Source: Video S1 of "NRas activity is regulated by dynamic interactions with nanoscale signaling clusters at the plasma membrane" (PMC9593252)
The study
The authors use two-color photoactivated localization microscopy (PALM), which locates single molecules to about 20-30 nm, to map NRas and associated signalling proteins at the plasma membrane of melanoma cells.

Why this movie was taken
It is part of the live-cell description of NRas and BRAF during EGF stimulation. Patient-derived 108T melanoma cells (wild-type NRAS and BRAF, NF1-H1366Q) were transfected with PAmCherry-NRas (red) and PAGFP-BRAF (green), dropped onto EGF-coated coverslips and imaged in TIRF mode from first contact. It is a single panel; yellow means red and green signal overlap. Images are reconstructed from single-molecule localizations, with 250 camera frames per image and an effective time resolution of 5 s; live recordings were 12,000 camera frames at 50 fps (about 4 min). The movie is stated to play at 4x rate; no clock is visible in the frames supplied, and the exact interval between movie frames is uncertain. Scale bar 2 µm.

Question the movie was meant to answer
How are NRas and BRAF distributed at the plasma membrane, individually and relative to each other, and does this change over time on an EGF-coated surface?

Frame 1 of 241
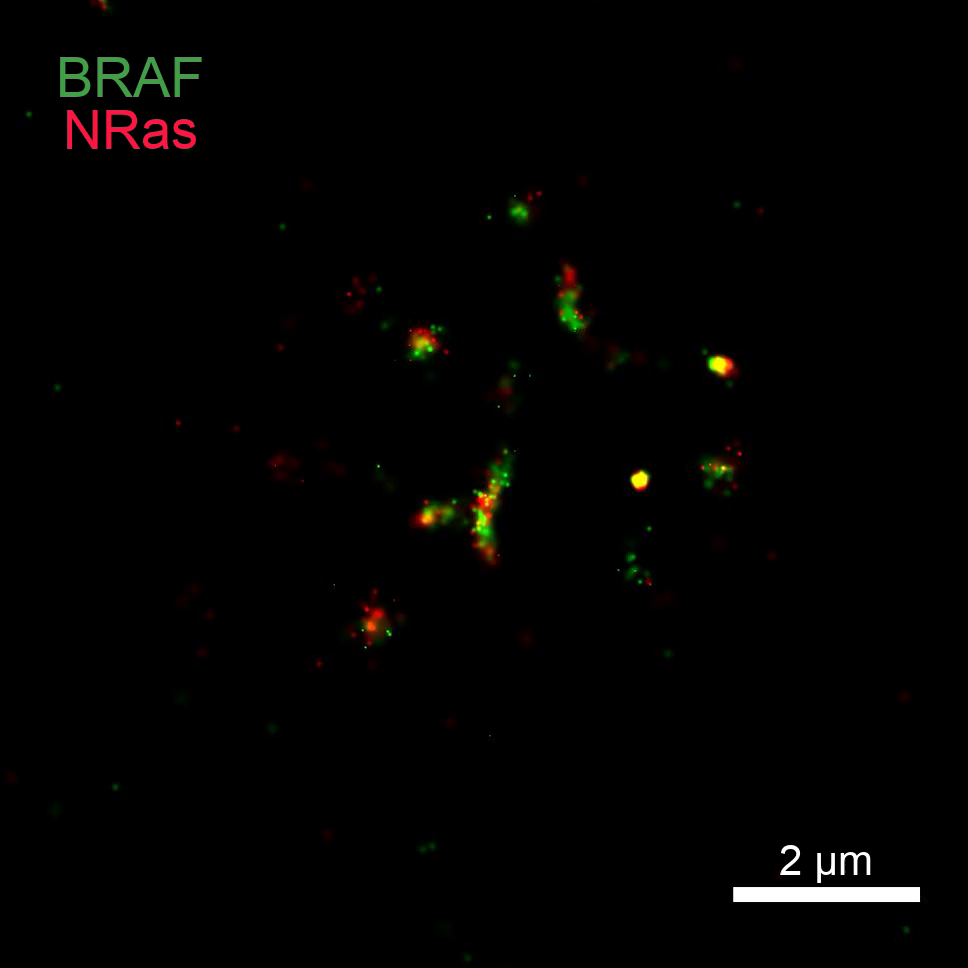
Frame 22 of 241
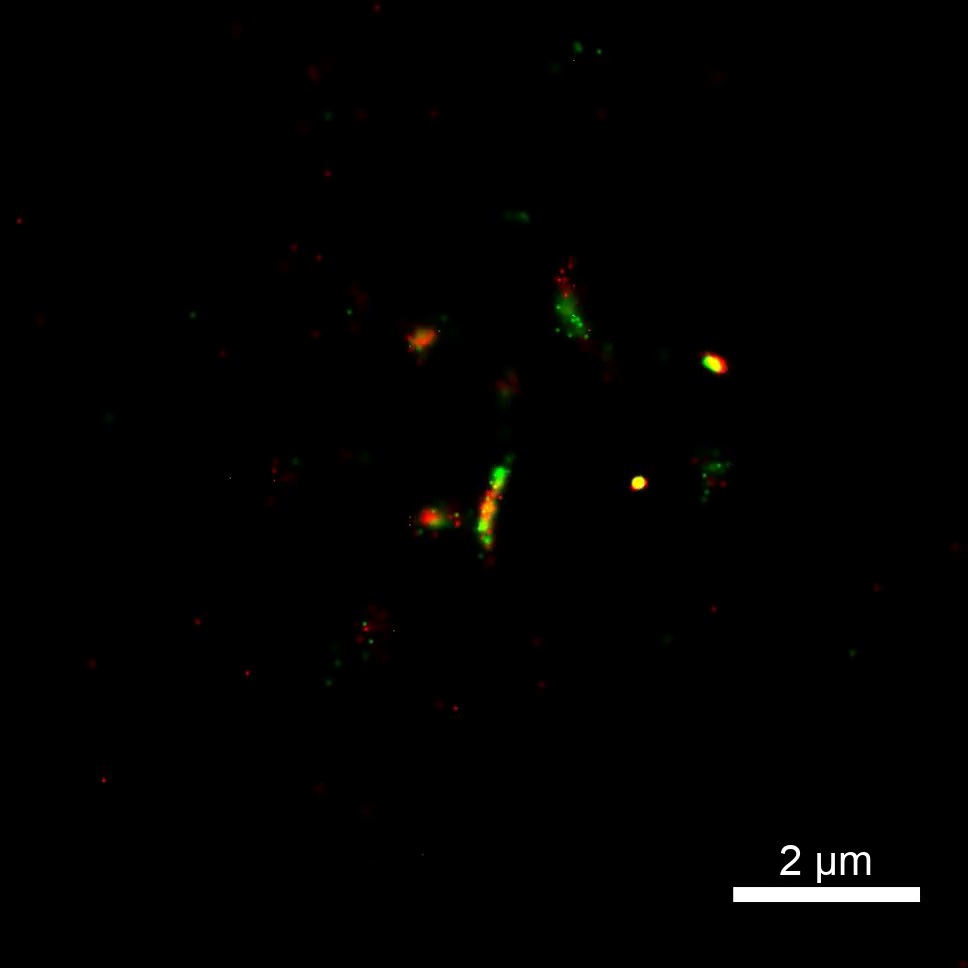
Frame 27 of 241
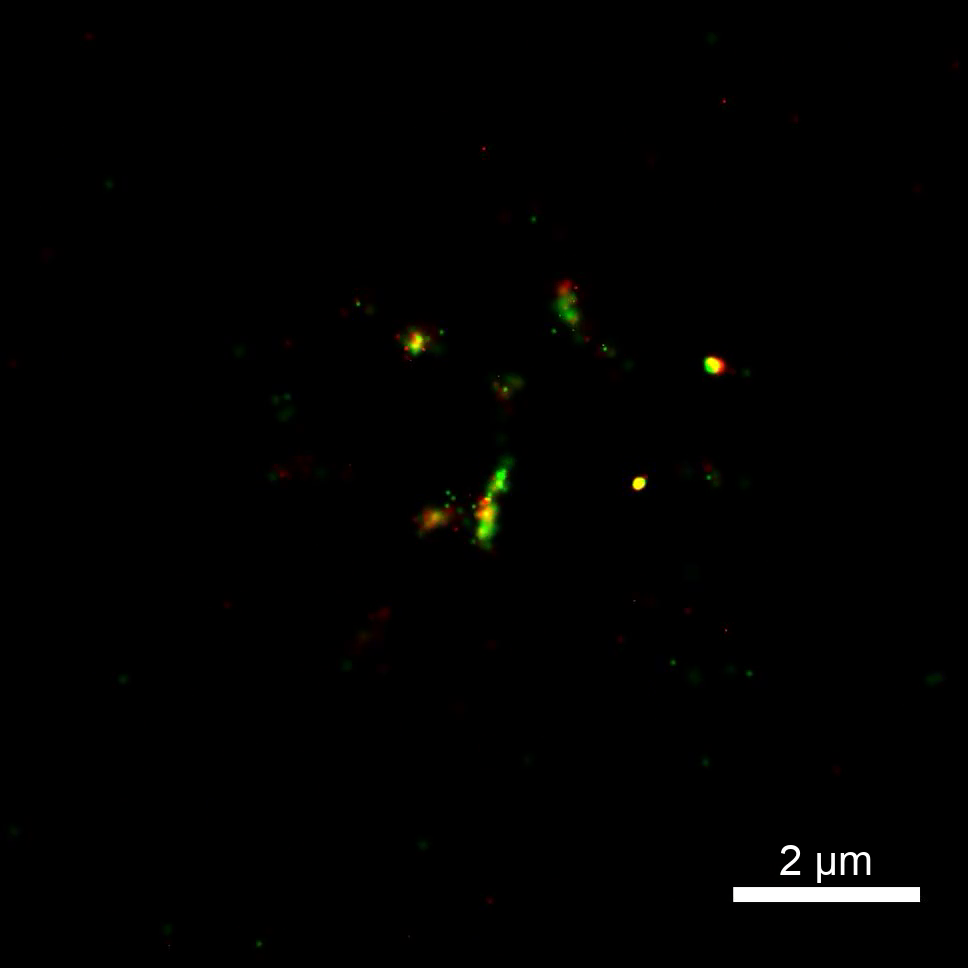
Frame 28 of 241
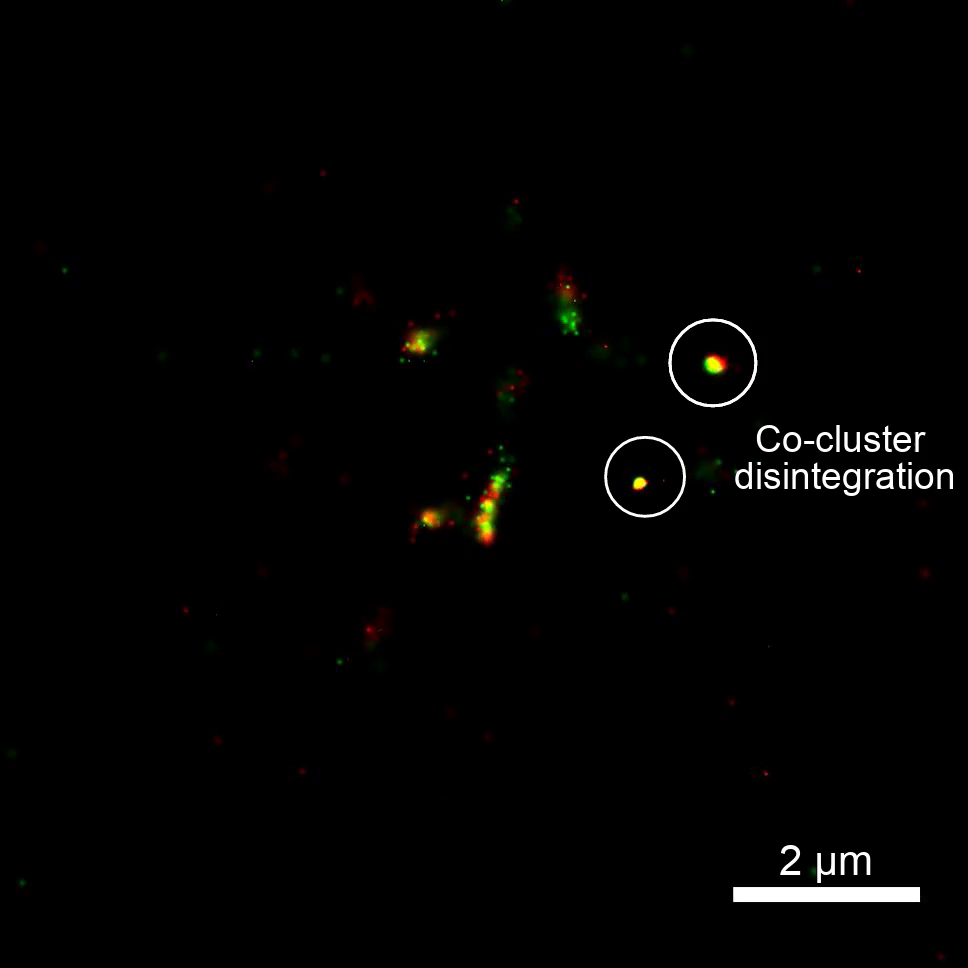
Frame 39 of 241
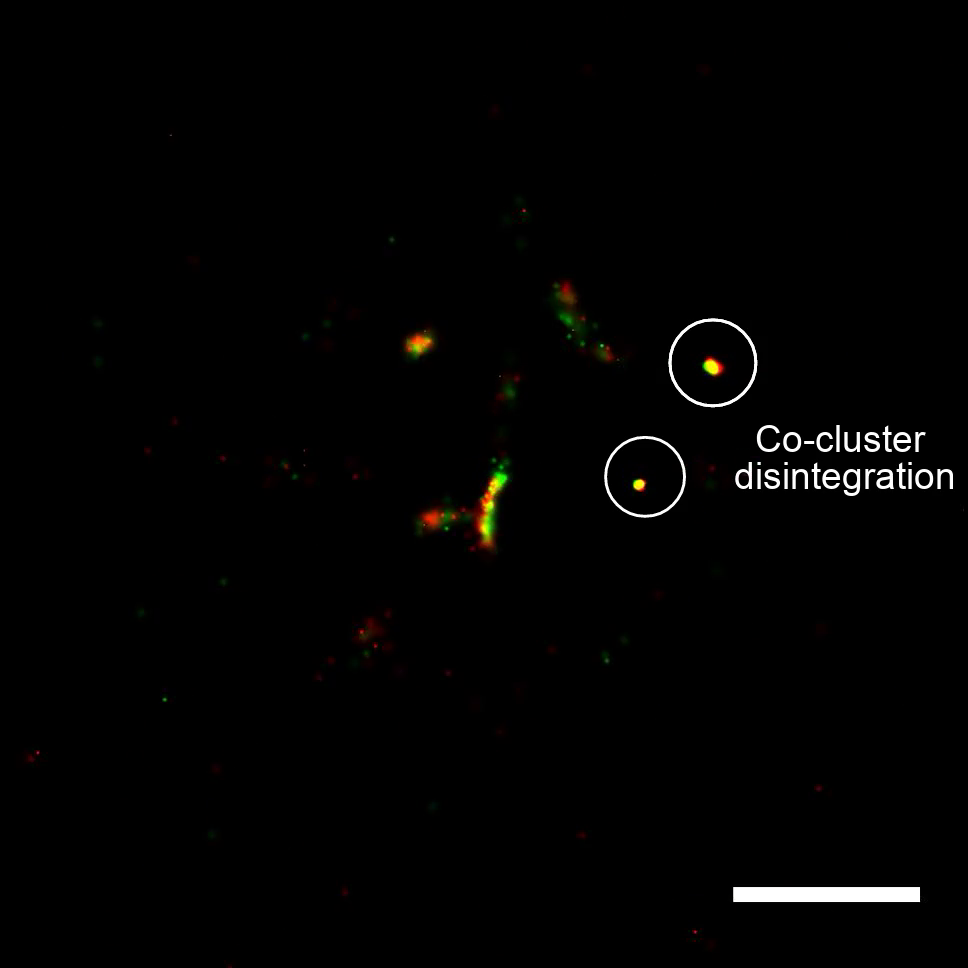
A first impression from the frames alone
NRas often lies on the outward side of a contact and BRAF on the inward side. Seen: the upper site has NRas at its outer tip and BRAF inward throughout. The upper right cluster has its NRas fringe outward from frame 1, widening into side-by-side patches by 117. The ridge-end cluster has NRas at its outer lower end in frames such as 133 and 138, and the ridge's NRas-rich flank (39-57) faces away from the middle. The notes compare these offsets only with a uniform channel shift. Exceptions: the left co-cluster changes orientation, and the lower-left contact often has BRAF at its outer end (186-193, 241). Inference: cell-scale polarity, such as NRas at protrusion tips with BRAF nearer the base, or protrusions whose tip is membrane-rich and whose base contains more cytosol. A radial chromatic error would look similar, but an offset near 0.1 µm within about 2 µm of the middle would need a magnification mismatch of several percent, and at the right cluster the offset grows with time.

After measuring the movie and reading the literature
NRas tends to sit outside BRAF at contacts
In one melanoma cell touching an EGF-coated surface, the NRas signal lay further from the middle of the group than its partner BRAF at 8 of 9 contacts (clearly so at six or seven), but one clear contact pointed the opposite way, and no cell outline or colour-alignment control is available to say why.

A cell dropped on an EGF-coated surface touches it first at a few small contacts. The first reader saw NRas on the outward side of several contacts and BRAF on the inward side, and suggested polarity across the cell. The tests that would settle the cause cannot be run here: there is one cell, no second movie, no alignment beads, no membrane or cytosol marker, and no outline of this cell.

The observation itself partly holds. NRas lay outward of BRAF at 8 of 9 separable contacts, with direction more aligned than chance (p=0.0009), and the count stays at 8 of 9 when the centre is computed from the other contacts or a common shift is removed. At the upper contact the offset is about 120 nm in every usable frame; at the upper right it grows from about 40 to about 200 nm. One of the eight, the branch, is not distinguishable from zero, and left and right are only about 20 nm.

Several measurements go against a strong claim. The lower-left contact is reversed by 125 nm. In early frames, removing the mean shift leaves 5 of 8 (p=0.33). Late, the raw count is 7 of 9 (sign test p=0.09). The six contacts the reader had not nominated have almost no net offset (5 nm, p=0.43), although 5 of 6 point outward.

A second measure does not depend on fine colour alignment: late in the movie the NRas share of signal rises from 0.27 near the middle to 0.73 at the edge. Per contact this is only suggestive (p=0.06).

Colour misalignment is not excluded for the small offsets, but a shift, magnification and rotation together remove little of the pattern, which also changes with time differently at different contacts.

The cause is untested. NRas moving outward at the upper right while BRAF stays put would fit lipid-anchored NRas marking newly touching membrane. A protrusion with NRas at its tip and BRAF at its base does not fit lower left, the most elongated and most radial contact, where BRAF is outermost.

The source paper measures mixing, not direction. Its Fig 3A shows one uncommented NRas cap, and it reports NRas around Grb2 and NF1 clusters in fixed cells. Beyond that, only the outward direction relative to BRAF is new, in one cell. It is a lead for a bead-calibrated repeat, not an established polarity.

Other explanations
1) Local side-by-side domains whose directions agree by chance, with three of nine nominated because they fit (about 25%). For: one cell; no net magnitude in the other six (p=0.43); early pattern not robust to shift. Against: direction p=0.02 in those six; 8 of 9 with a leave-one-out centre; outward rise in NRas share.

2) Channel misalignment (about 15% as main cause). For: I found no bead registration or drift correction in the Methods text; a mean shift of 34 nm upward accounts for the early small-offset agreement; isolated dots gave no pair close enough to test alignment. Against: shift plus magnification plus rotation removes little (rms 53 to 47, 54 to 47, 78 to 69 nm) and would need 9-17 nm/µm, changing with time; upper right grows while upper shrinks and lower left is reversed.

3) TIRF depth difference between 561 and 488 nm light (about 5%). For: red reaches about 15% deeper (established optics). Against: my estimate is a few percent change in red share per 100 nm of lift, too small for 100-200 nm offsets (inference).

4) Saturated display or thresholding: capping at 80 gives similar offsets; thresholding changes significance but not the 8 of 9 sign count.

5) NRas dispersing before BRAF as clusters dissolve: seen in the paper's own description and in falling NRas at upper right; explains growth of separation but not its outward direction. May contribute.

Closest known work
Nearest, opened: PMC9593252 itself. Same: live co-clusters, an NRas cap in Fig 3A, NRas peripheral to Grb2 and NF1 clusters. Left as new: only the outward direction of NRas relative to BRAF, in one cell.

PMC12692423 (passages opened): same group, live NRas and PI3K from first contact on EGF coating; BRAF enters NRas clusters less homogeneously. No outward order in the passages read.

PMC5821895 (passages opened): early T-cell contacts identified with microvilli; CD45 separates from TCR, separation grows over time, bead checks described. Same kind of segregation in early contacts; different proteins, around each contact rather than oriented in the cell.

PMC12377714 (passages opened): Ras activity biased to the front of migrating cells. Activity, not NRas-versus-BRAF position.

PMC6625090 (passages opened): Ras isoforms sense curvature and it cites N-Ras anchor dependence on curvature; a possible mechanism only.

Others seen only as search openings. Yakovian et al. 2021 (Cancer Research) was not available to read.

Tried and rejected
Large overlapping windows mixed neighbouring contacts; replaced by separate territories. A blue-channel mask for the labels also removed saturated cluster cores (seen); redone without it. A check's statistics are superseded for that reason. Background cross-correlation peaking at zero shift was not used as an alignment control: it included cluster fringes and possible video colour compression; isolated dots gave no usable pairs. Shift, magnification and rotation fit: insufficient. Leave-one-out centre and shift subtraction: pattern survives overall, mid and late, but early frames fail after mean-shift subtraction. One late median-shift value was undefined (a contact's vector became zero) and is not used. The NRas-tip, BRAF-base account was rejected as a general rule because lower left is reversed.

